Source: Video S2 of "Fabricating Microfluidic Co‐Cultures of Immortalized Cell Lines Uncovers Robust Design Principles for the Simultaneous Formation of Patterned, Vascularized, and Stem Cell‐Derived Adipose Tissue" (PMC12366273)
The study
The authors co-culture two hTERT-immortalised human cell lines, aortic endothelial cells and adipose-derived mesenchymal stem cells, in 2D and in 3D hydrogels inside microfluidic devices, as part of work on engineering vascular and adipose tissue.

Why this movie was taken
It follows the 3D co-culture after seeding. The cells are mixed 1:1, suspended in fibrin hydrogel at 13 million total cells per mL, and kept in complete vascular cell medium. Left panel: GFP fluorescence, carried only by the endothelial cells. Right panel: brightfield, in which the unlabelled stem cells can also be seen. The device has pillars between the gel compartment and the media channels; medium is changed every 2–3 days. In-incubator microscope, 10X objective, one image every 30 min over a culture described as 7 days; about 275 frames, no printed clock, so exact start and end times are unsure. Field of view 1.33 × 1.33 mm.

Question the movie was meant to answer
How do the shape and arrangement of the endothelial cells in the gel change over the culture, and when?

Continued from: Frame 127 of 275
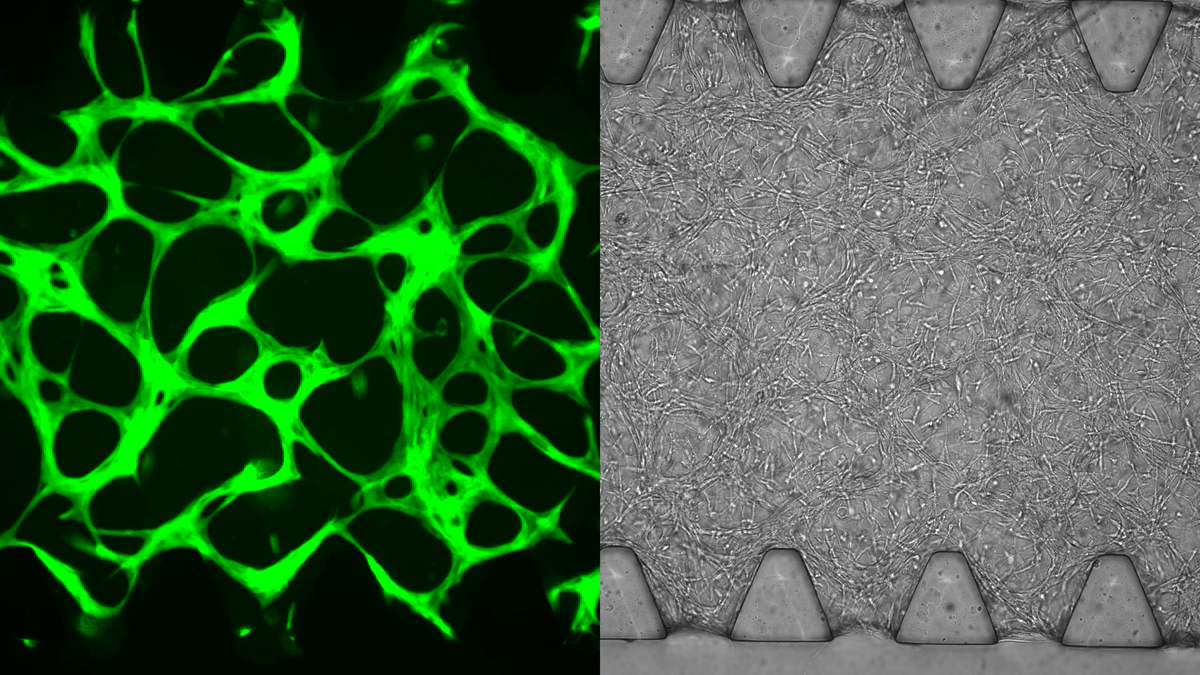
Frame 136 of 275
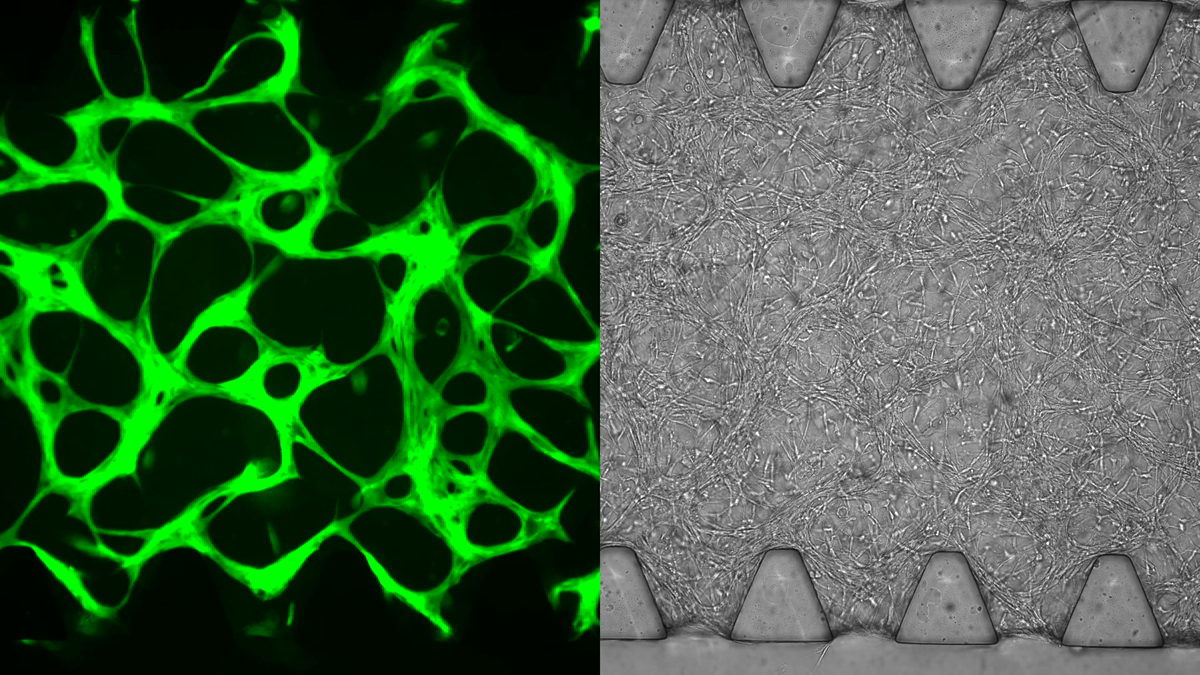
The endothelial cells are holding a mature, slowly changing network: over about 4.5 hours the main cords, junctions and large loops keep their places, and no main link breaks. The corridor bridges persist, as does the fine strand between the central clump and the arch, so these links are probably anchored, although a junction is still not proven. The two weakest links, the cross-link in the upper-left loop and the strand beside the upper pillars, are by now faint threads. The spike on the clump's upper edge shortens into a low, ragged fringe, fitting a protrusion that found no partner.

Small openings keep tightening, while the slit and pinhole low in the broad central column hardly change. Lengthwise streaks along this column probably mark elongated cells or flattened sheets under tension, and do not show lumens. In the column's oval loop, the hook's stalk draws back almost to the wall, leaving a faint ring. In the next loop outward, a small body gains a sharper, brighter tip but stays separate, perhaps probing or shifting in depth.

In brightfield the spindle cells and gel edges hold steady, so the two populations appear close to mechanical balance along the main cords.

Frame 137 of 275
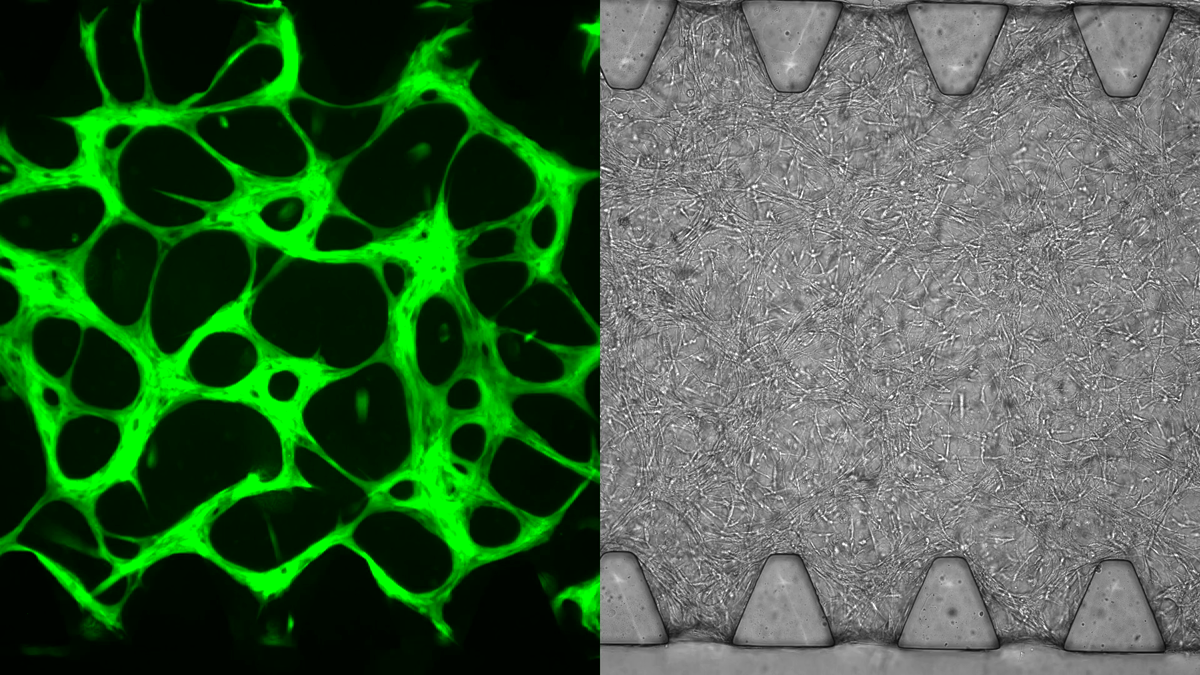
The endothelial cells keep the network's main cords, junctions and large loops, but have remodelled far more than a half-hour step allows. Small round openings have lost between about a tenth and nearly half of their area, and by the pace of the preceding hours the whole change would have taken some ten hours or more. The field has also shifted and refocused, so an unrecorded pause, as around a medium change, is very likely; these are slow events cut short, not a burst.

The weakest links have met opposite fates. The strand beside the upper pillars, lately a faint thread, is now brighter and continuous to the neighbouring junction. The thin cross-link in the upper-left loop has parted at the end where it had been thinning, leaving a pointed process and merging two gaps. The blind end at the foot of the central column appears to reach the cords beside it, and the spur at the end of the lower arch is longer. The hook in the oval loop has lost its stalk and is an isolated ring, while the small bright body in the next loop now lies on a thin cord.

The fine streaks and dark specks within cords are only slightly more distinct and could reflect the new focus; they mark aligned cells or GFP-poor spots, but not lumens. Brightfield spindle cells still fill the gaps.

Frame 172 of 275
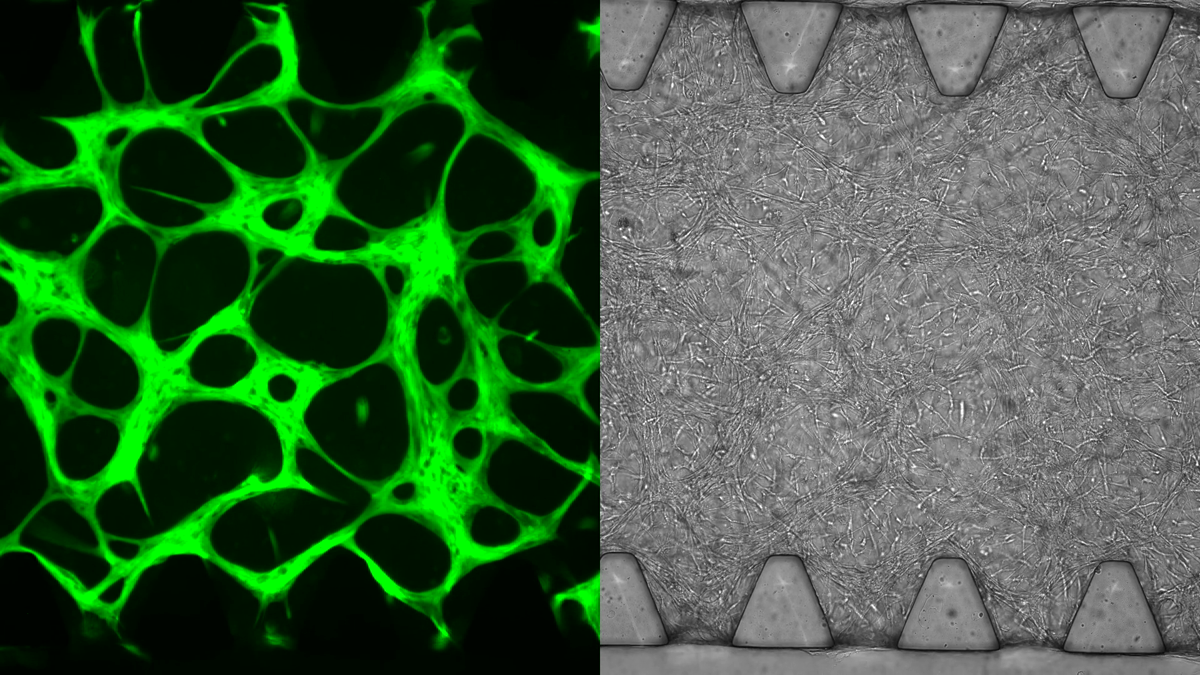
The endothelial cells keep the network's main frame in place for about 17.5 hours, while its edges go on testing and reinforcing links. The once-faint strand beside the upper pillars roughly doubles in brightness and becomes a thicker, smooth arch, and the tentative contact at the foot of the central column fills into a continuous junction. Both have lasted, so they are unlikely to be focus artefacts; cells or membrane have probably been recruited along tensed contacts.

Protrusions have different fates. The lower arch's spur advances gradually toward that junction but has not clearly joined it. A spike on the central clump's edge lengthens in the first 6 hours, then withdraws to a ragged stub, fitting a failed search for a partner. The freed process in the upper-left loop lengthens yet stays blind-ended, and a fine new process leaves the central clump late on. Near the upper pillars, two ragged extensions curve toward each other around a small space that is still open on one side. Small round openings keep narrowing slowly.

In brightfield, spindle cells remain dense and bundled, and the gel stays anchored. The stem cells may help hold this frame, but the movie cannot isolate their contribution.

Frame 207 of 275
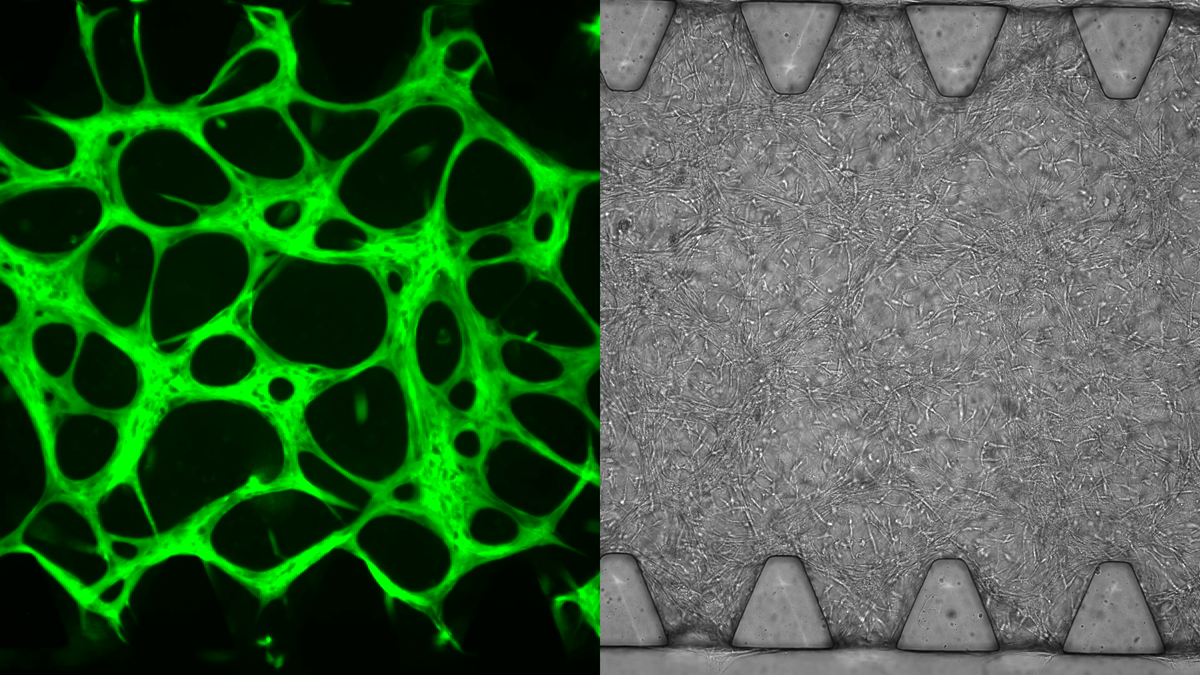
The endothelial cells keep the same main cords and loops for another 17.5 hours and now mainly resolve their unfinished links. The lower arch's spur, earlier advancing without joining, gradually reaches the cord by the central column's foot, apparently closing a narrow gap. A process in the lower-left loops also extends to, or overlaps, the cord below. Near the upper pillars, the two curving extensions meet about halfway through and enclose a small loop. The link between the central clump and the arch above fills from a pointed tip and thin strand into a broader, multistranded edge, consistent with cells or membrane being recruited. By contrast, the freed process in the upper-left loop withdraws to a short, forked stub, fitting an unanchored probe.

Small openings mostly go on closing: a triangular hole beside the upper central column becomes rounder as it shrinks. Within the cords, GFP-poor specks and slits become more distinct. Cells may be flattening, sliding apart or sharing space with unlabelled stem cells; early internal cavities are possible but unproven. Dense spindle cells and anchored gel persist in brightfield, so late remodelling remains local rather than a collapse.

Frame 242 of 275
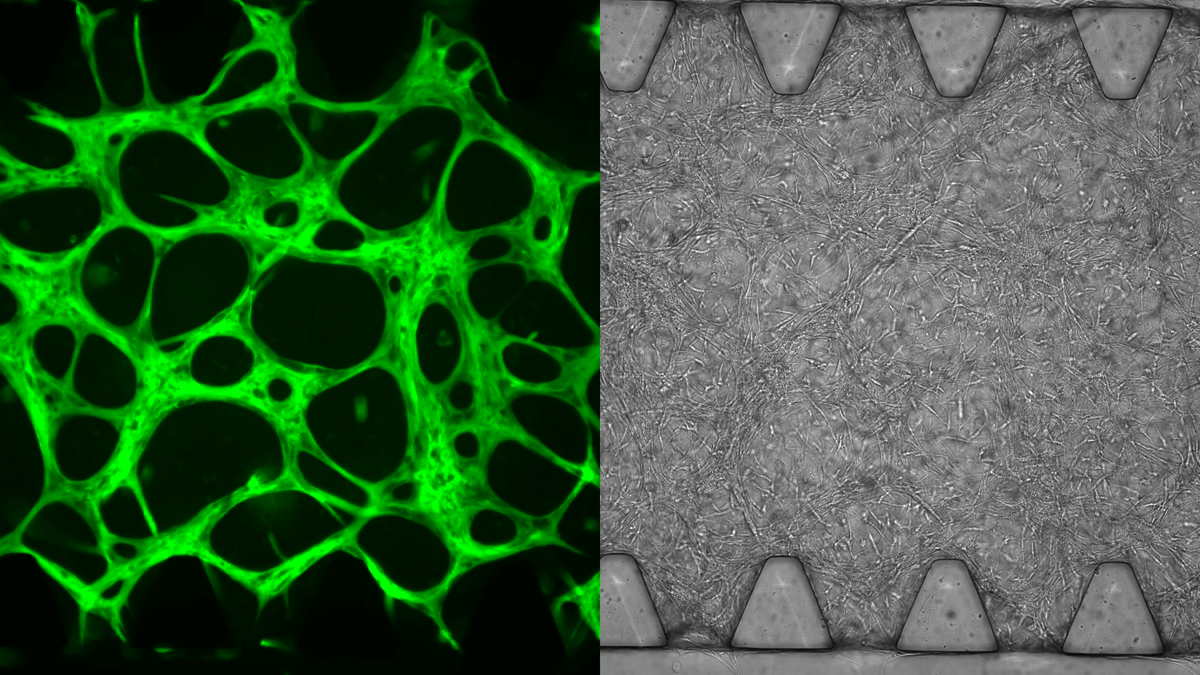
The endothelial cells keep their network almost unchanged for another 17.5 hours, with no main cord breaking and the large gaps losing only a few per cent of their area, so the frame outlasts the phase that built it. Recent joins are consolidating: the lower arch's spur merges into the cord at the central column's foot as a fuller, continuous strand, and the strands between the central clump and arch remain. Tension and added cells or membrane probably reinforce both. Beside the upper pillars, a thin process lengthens from a small loop but ends blindly, so probing continues. The forked stub in the upper-left loop persists without finding a partner.

GFP looks more streaked and patchy, and the cords dim by about 7% across the field. The area they cover grows slightly and the field's total GFP falls only about half as much as the cords dim, so part of the change is probably cells spreading thinner or sharing space with stem cells, with bleaching or lower expression also possible; lumens remain unproven. Brightfield spindle cells stay dense and bundled, including a long diagonal bundle that was already there, without measurably better alignment, and the gel stays anchored.

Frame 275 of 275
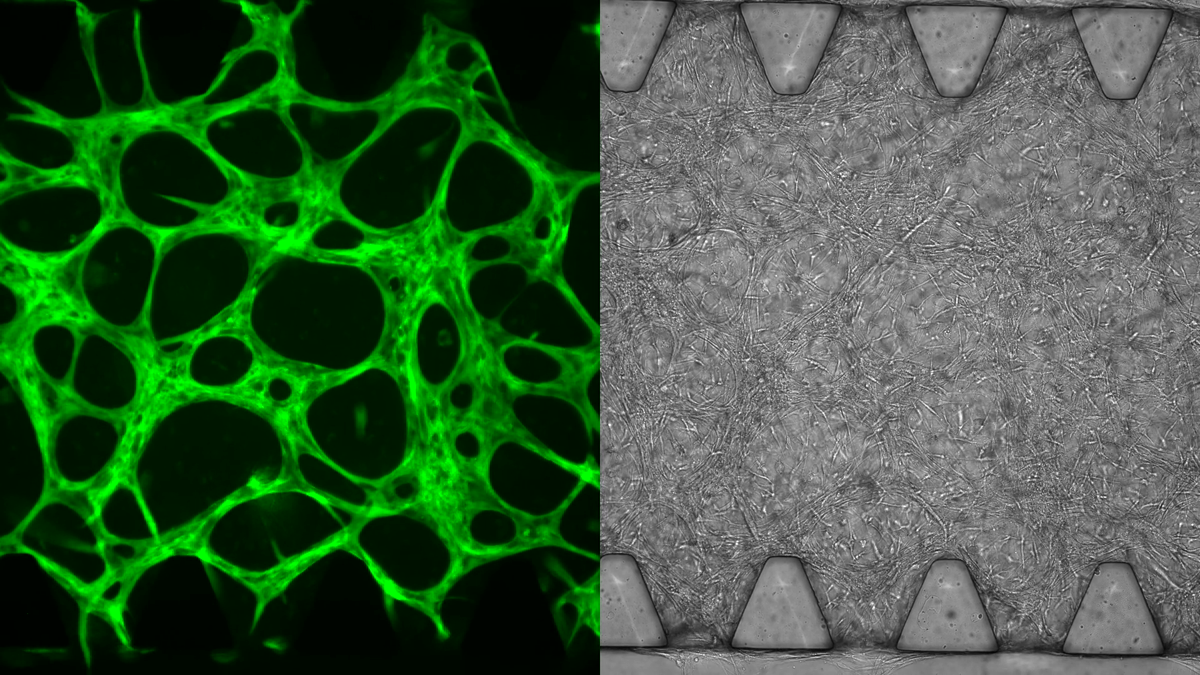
The endothelial cells end the movie with a persistent, connected network: over about 16.5 hours no main cord breaks, and the large gaps keep their rounded shape and lose only about 5% of their area. Only the margins change. Near the lower left pillars a spike lengthens toward the medium channel, and the process from the small loop by the upper pillars now reaches close to, or overlaps, the neighbouring cord. The upper-left forked stub still finds no partner. The hole beside the upper central column continues its steady narrowing, so it looks like cells closing a gap rather than a growing cavity.

GFP is dimmer and more streaked within cords across the field, probably because cells are thinning and aligning, or because of bleaching; outlines that slightly broaden argue against extensive loss. Bundled spindle cells and the anchored gel persist.

Overall, cells formed separate branching pieces within about 10 hours, linked them across the field between about 20 and 35 hours, coarsened this network, then mainly reinforced that frame, with stem cells probably helping stabilise it. Perfusable lumens remain untested.

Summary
Endothelial cells, mixed with unlabelled stem cells in fibrin, assembled a connected network by rearranging themselves, then kept it. Times are nominal, counted from frame 1. GFP-marked cells began as scattered round cells and clumps, put out processes within 3–4 hours, and formed many separate branching pieces by about 10 hours. Cords thickened and loose fragments disappeared. Between about 20 and 35 hours the pieces linked into one field-spanning network, the last step being thin bridges across a central corridor. Junction-coupled cells probably pulled on each other and on fibrin while weakly anchored links failed. From about 45 to 63 hours, the corridor links became smooth bridges. The main frame then held to the end, about 137 hours of frames, while small openings slowly closed and edge cells kept probing: processes that reached a partner often thickened, whereas blind ones often withdrew or stalled.

The stem cells probably account for most of the spindle-shaped, later bundled cells in brightfield. They may supply growth factors, matrix and mechanical support, but the movie has no culture without them. In a comparable fibrin chip, endothelial cells alone formed aggregates and no connected network (PMC8861308). The gel stayed anchored to the pillars, arguing against bulk collapse.

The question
The endothelial cells change from dispersed, compact cells (frame 1) to separate branching pieces (by frame 22, about 10 hours), then to thicker cords that join across the field (frames 40–71, about 20–35 hours) around larger, rounder gaps. With well-lit contacts counted, the largest piece holds about a third of the GFP area at frame 40 and 95% at frame 60; a stricter count reaches about 90% by frames 70–83. Corridor links firm up around frames 92–127, and the connected frame persists through frames 172–275 with mainly local changes.

The movie answers the question clearly for shape, arrangement and order of events in this field, but only partly for exact timing and three-dimensional structure. The steps to frames 84 and 92 each contain about 3–4 hours' worth of change, and the step to frame 137 some ten hours or more, so pauses are likely there. They would explain part of why 275 half-hour steps fall short of seven days, and later times are minimum values. One projected view cannot prove junctions, lumens or the stem cells' contribution.

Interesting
1. Thinning does not decide a link's fate. A cross-link in the upper-left loop formed by frame 84, thinned gradually and had broken by frame 137. A strand beside the upper pillars faded to a thread by frame 136, yet was brighter at 137 and a robust arch by 172. The different outcomes are clear; whether tension, cell supply or stem-cell support decided them is a guess. Junction and membrane labels, with laser cuts or myosin inhibition, would test it.

2. Late cords become streaked and speckled with GFP-poor spots: this texture is nearly flat from frame 127 to 172, then about doubles by 275. Cells may be flattening and aligning, sharing cords with stem cells, or forming cavities. I am confident of the texture, not its cause; total GFP falls less than cord brightness, so bleaching alone is a poor explanation. Confocal imaging of VE-cadherin, stem-cell label and podocalyxin, plus dextran perfusion, would separate these.

3. Faint, blurred GFP objects remain inside large gaps from about frame 84 to 275 without clearly joining cords; at the end one trails a faint process toward the wall. They may be viable endothelial cells at another depth, or debris. Persistence is fairly sure, identity is not. Z-stacks, viability dye and tracking would tell.

